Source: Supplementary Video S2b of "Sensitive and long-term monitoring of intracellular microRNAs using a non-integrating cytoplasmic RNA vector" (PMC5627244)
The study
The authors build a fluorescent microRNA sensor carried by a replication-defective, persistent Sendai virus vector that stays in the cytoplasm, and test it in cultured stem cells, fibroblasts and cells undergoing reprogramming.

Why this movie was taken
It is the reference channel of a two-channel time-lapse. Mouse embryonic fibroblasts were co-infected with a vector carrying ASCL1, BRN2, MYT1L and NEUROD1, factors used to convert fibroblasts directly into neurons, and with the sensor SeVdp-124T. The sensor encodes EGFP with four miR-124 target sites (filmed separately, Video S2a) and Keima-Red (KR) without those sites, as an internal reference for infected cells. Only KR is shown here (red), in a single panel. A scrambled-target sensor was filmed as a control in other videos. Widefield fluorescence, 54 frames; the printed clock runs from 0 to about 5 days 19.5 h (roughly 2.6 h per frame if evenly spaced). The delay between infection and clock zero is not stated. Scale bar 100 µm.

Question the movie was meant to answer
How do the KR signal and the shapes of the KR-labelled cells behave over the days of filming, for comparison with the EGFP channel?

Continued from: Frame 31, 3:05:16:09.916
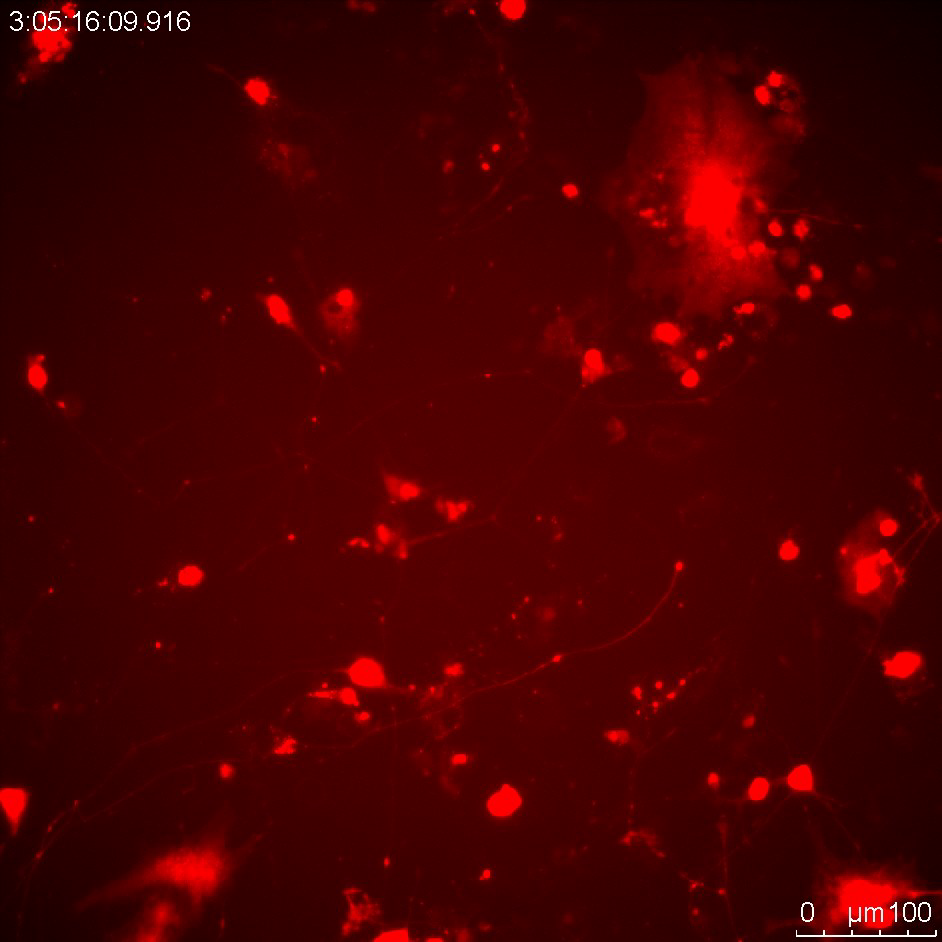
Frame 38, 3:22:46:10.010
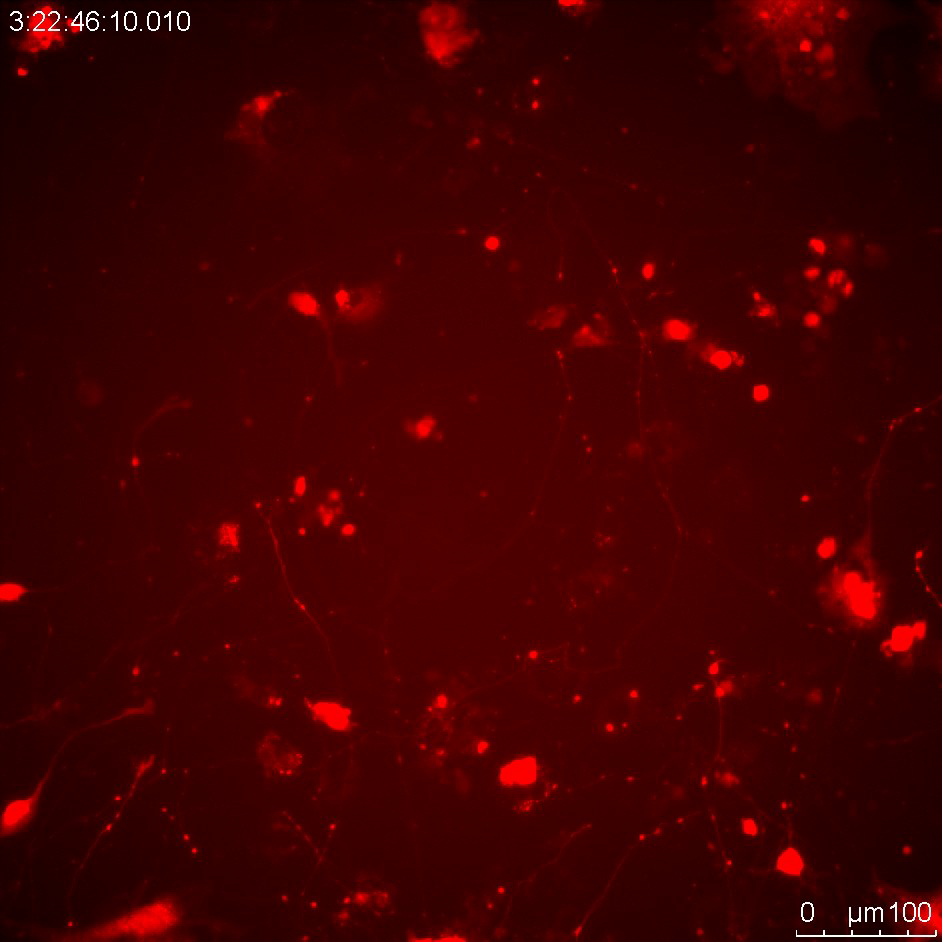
Axon-like outgrowth continues over these 17.5 h. The process from the lower left first creeps about 25 µm, so its compact bulb was probably a pausing growth cone. A second process, from a cell at the right, then meets it at the pause site, and a single shaft runs on from the junction. Its tip gains roughly 90 µm in 2.5 h, slows for 5 h, and advances another 95 and then 50 µm. Either axon, or both growing along each other, could own that tip. The shaft still bends at the junction, as if anchored there, and is now beaded; whether these are varicosities or early degeneration is unclear.

At the right, a process from the bright cluster appears to reach a small round cell, then turns toward the field edge, so contact did not hold it. Below the centre, the bright cell sends out a new process that gains about 100 µm in the last 2.5 h. The three-cornered cell at lower left mostly stays put while forming an arm of about 110 µm, ruling out a trailing tail. Separate beads nearby suggest pruning continues too.

The large flat cell migrates roughly 145 µm to the field edge, leaving small round cells behind. Its exit and the loss of other bodies cut the KR-labelled area further.

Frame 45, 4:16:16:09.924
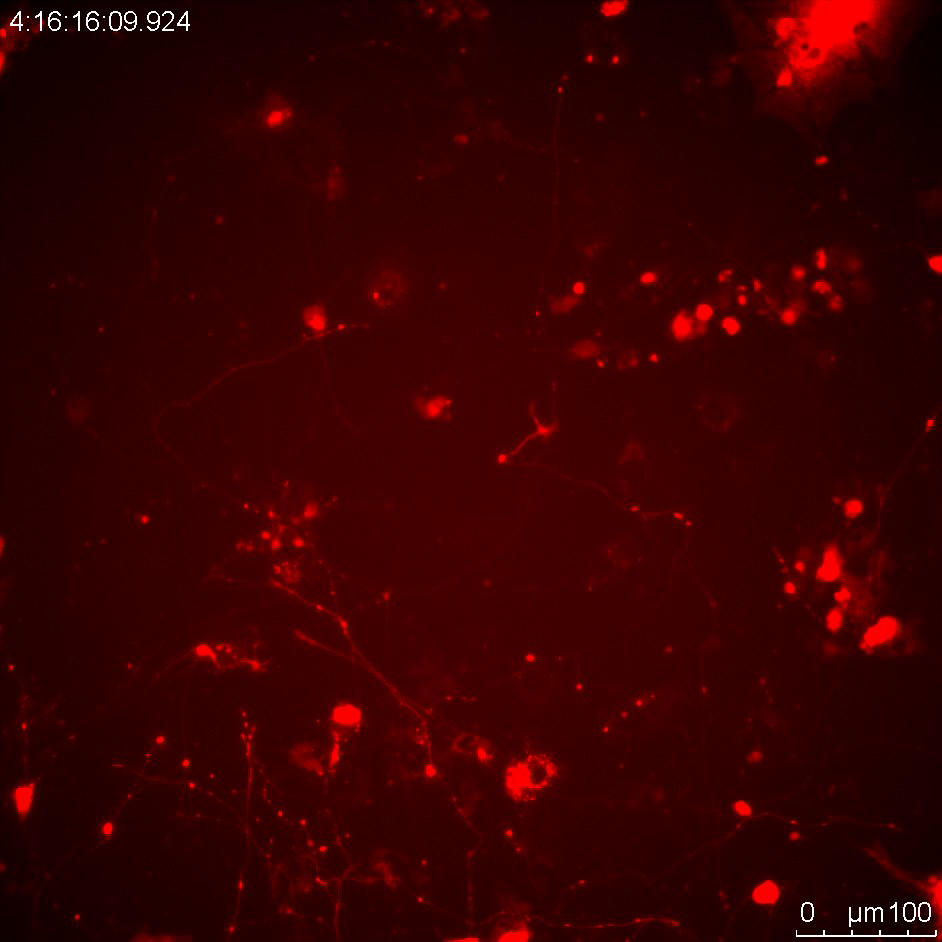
Axon-like growth continues, and one tip shows that turning back need not end it. The process that had just emerged near the bright cell below the centre advances about 70 µm, stalls, then curves back and passes the small upper-left cell, gaining over 200 µm in total, so contact again was not a stop signal. As its tip passes on, the older shaft stays in place and dims, which fits tip-led growth.

From the right, another process extends toward the centre, slowing from roughly 20 to under 5 µm/h. Its tip then shrinks to a compact bulb, draws back some 20 µm, and within 2.5 h carries short bright branches pointing another way. Growth-cone collapse followed by renewed actin protrusion fits this. Below the centre, a bright shaft appears over about 140 µm within 2.5 h, along a line where a faint thread already lay, and its end then forks. A new neurite growing along an older one fits, although filling of the existing thread is possible.

Other arms are lost: the lower-left cell withdraws or reroutes its 110 µm process. The bright right-hand cluster loosens into separate rounded bodies, by local rearrangement, dispersal or death. The large flat cell brightens abruptly, so thicker cytoplasm entering view is likelier than a KR surge.

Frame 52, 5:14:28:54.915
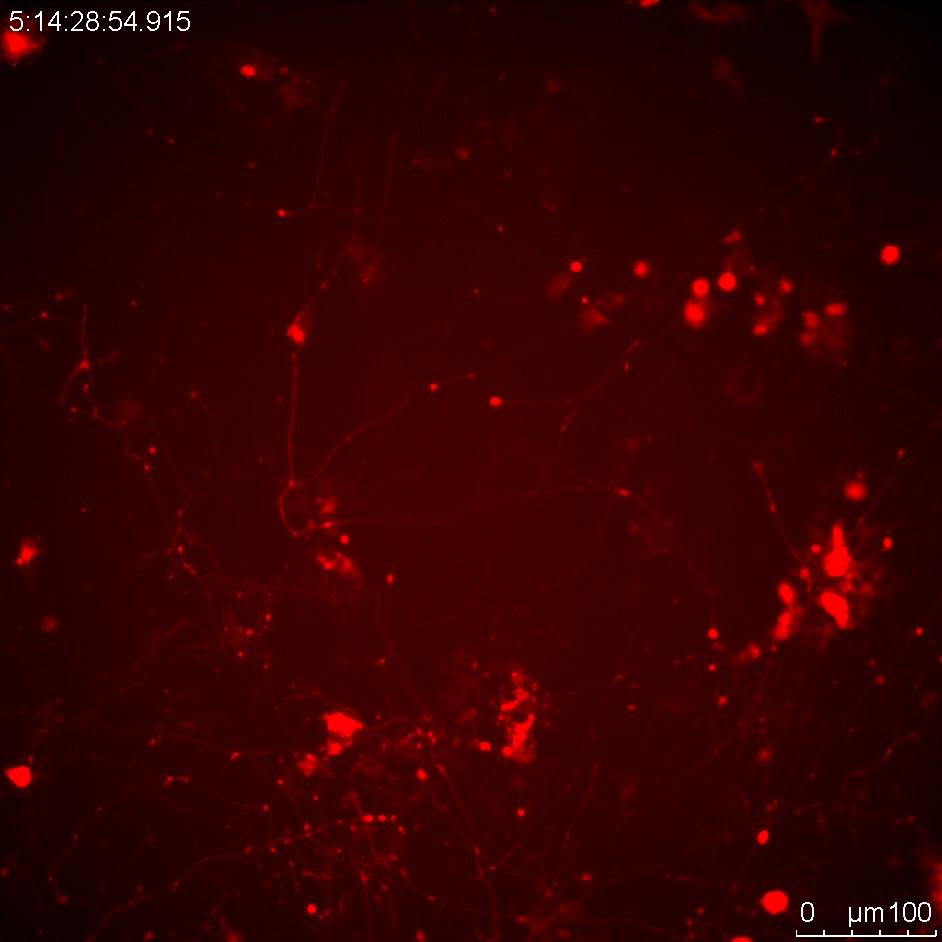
Growth cones are steering, branching and retargeting, and the culture now carries a widespread mesh of fine, beaded neurites. Near the centre, the short bright branches advance about 65 and then 40 µm toward the upper-right round cells, supporting recovery after collapse. After the longer gap that route is gone, and a replacement shaft runs left from the same beaded stretch. Its tip gains about 75 µm in 2.5 h, reaches the central-left clump by the next frame and then loops around it. In the last 2.5 h a bright shaft of about 110 µm joins this loop to the small upper-left cell, along a line where that cell already held a faint process. The tip probably grew on along it, although thickening of the cell's own process would look similar; the body hardly moves, so dragging is excluded.

At far left, a tip turns upward and gains roughly 60 µm in 2.5 h, then splits into several arms.

The right-hand cluster regroups and sends out fine processes, one about 75 µm long, so my suggestion of dispersal or death now looks wrong for much of it. The thick forked neurites at lower left fade, so pruning probably continues, while the large flat cell moves out of view. The remaining KR lies mainly in small bodies and neurites.

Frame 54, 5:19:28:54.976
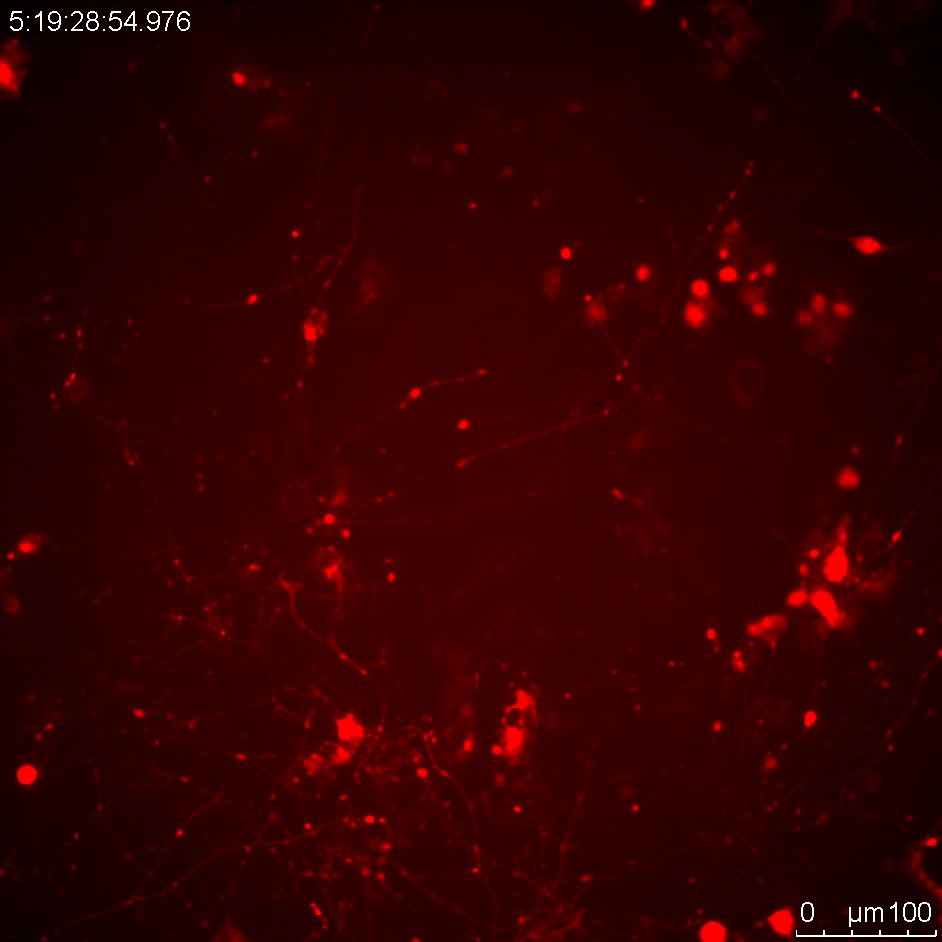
Outgrowth and pruning still run together as the movie ends, with the fastest growth now coming from the right-hand cluster. Its roughly 75 µm process advances its tip about 125 µm, forking on the way, then about another 100 µm as a single bright tip toward the centre. At 40-50 µm/h, this probably reflects strong growth-cone traction and rapid microtubule entry. The branch below the upper-right round cells gains about 50 and then 100 µm, passing between them. A flared tip leaving the lower cluster moves about 110 µm in the last 2.5 h.

The upper-left cell's link to the loop thins into beads and the loop fades, so that was no lasting connection; early degeneration, tension or defocus could explain it. The far-left arms also fragment. A round cell at upper right becomes a spindle with fine processes at both ends.

KR still marks the surviving cells and neurites, so it can show where an EGFP loss is not simply loss of the cell. But the area it fills has fallen about fivefold since clock zero, so it is not a constant reference, and conversion and miR-124 activity cannot be judged from it alone.

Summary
Sendai vectors replicate and express their genes in the cytoplasm, so infected fibroblasts can receive neuronal factors and Keima-Red (KR) together without the vector entering the nucleus. For roughly the first 30 h, most KR-labelled cells behaved as stressed or motile fibroblasts that rounded, respread and repolarised, and most thin processes were lost or rerouted. A few growth-cone-led processes were already present, however: a forked one at 7.5-12.5 h, and another entering from the lower edge from 22.5 h, both at about 30-45 µm/h. By 1 d 16 h to 1 d 23.5 h, processes grew while their shafts or cell bodies stayed nearly still, as axons led by growth cones would. One long shaft broke into beads by about 2 d 9.5 h while a neighbour kept growing. From day 3, some bodies seemed to follow their leading processes, and tips paused, turned and branched. A fine, beaded mesh filled much of the lower field by 5 d 14-19 h, as outgrowth and pruning continued. KR-labelled area fell from about 17% to 3.5% of the field, and distinct labelled bodies from about 70 to 27.

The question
The movie answers this partly. KR-labelled cells change from mainly round, angular or spread shapes (0 and 15 h), through small cells with thin processes (1 d 11 h), to long processes (2 d 17 h) and a neurite mesh (5 d 19.5 h). KR remains detectable in surviving bodies and fine processes, but it is not constant: the labelled area declines almost throughout, through loss and shrinkage of cells and possibly dimming. Early bodies are saturated, and bleaching and focus are not controlled.

The companion videos show why this matters. EGFP in the same field falls further, from about 14% to 0.2% of the area, and the share of KR-labelled bodies with detectable EGFP drops from 87% to 22%. With the scrambled sensor, KR area also falls (14% to 5.6%), and the EGFP-positive share of KR bodies drops from 94% to 49%. Stronger EGFP loss with the miR-124 sites therefore fits miR-124 activity, but part of the loss occurs without them. These are single fields with saturated signals, and neuronal identity needs markers.

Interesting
First, large KR-bright bodies become scarce (those wider than 35 µm fall from 18 to none) while small cells and neurites remain. Fibroblasts may die, detach or leave, or converting cells may shrink. The vector derives from a noncytopathic strain (PMC5072705), so infection alone is an uncertain cause. Following single cells with a nuclear label and a death dye, over a wider area, would separate these.

Second, one axon-like process fragmented by 2 d 9.5 h while its neighbour advanced, so early loss was selective. It thinned and beaded first, as sensory axons do after SARM1 activation and late calcium entry (PMC8612704), but failure of a stressed parent cell would also fit. I am fairly sure of the fragmentation, unsure of the mechanism. Calcium imaging, a cell-death dye, and SARM1 or calpain inhibition would test it.

Third, one tip shrank to a bulb and drew back, then formed new branches within 2.5 h (by 4 d 16 h). This suggests growth-cone collapse and recovery, with moderate confidence because the sampling is coarse. Live actin and microtubule labels at minute intervals, with tau and βIII-tubulin staining afterwards, would test both the mechanism and whether these processes are truly axons.

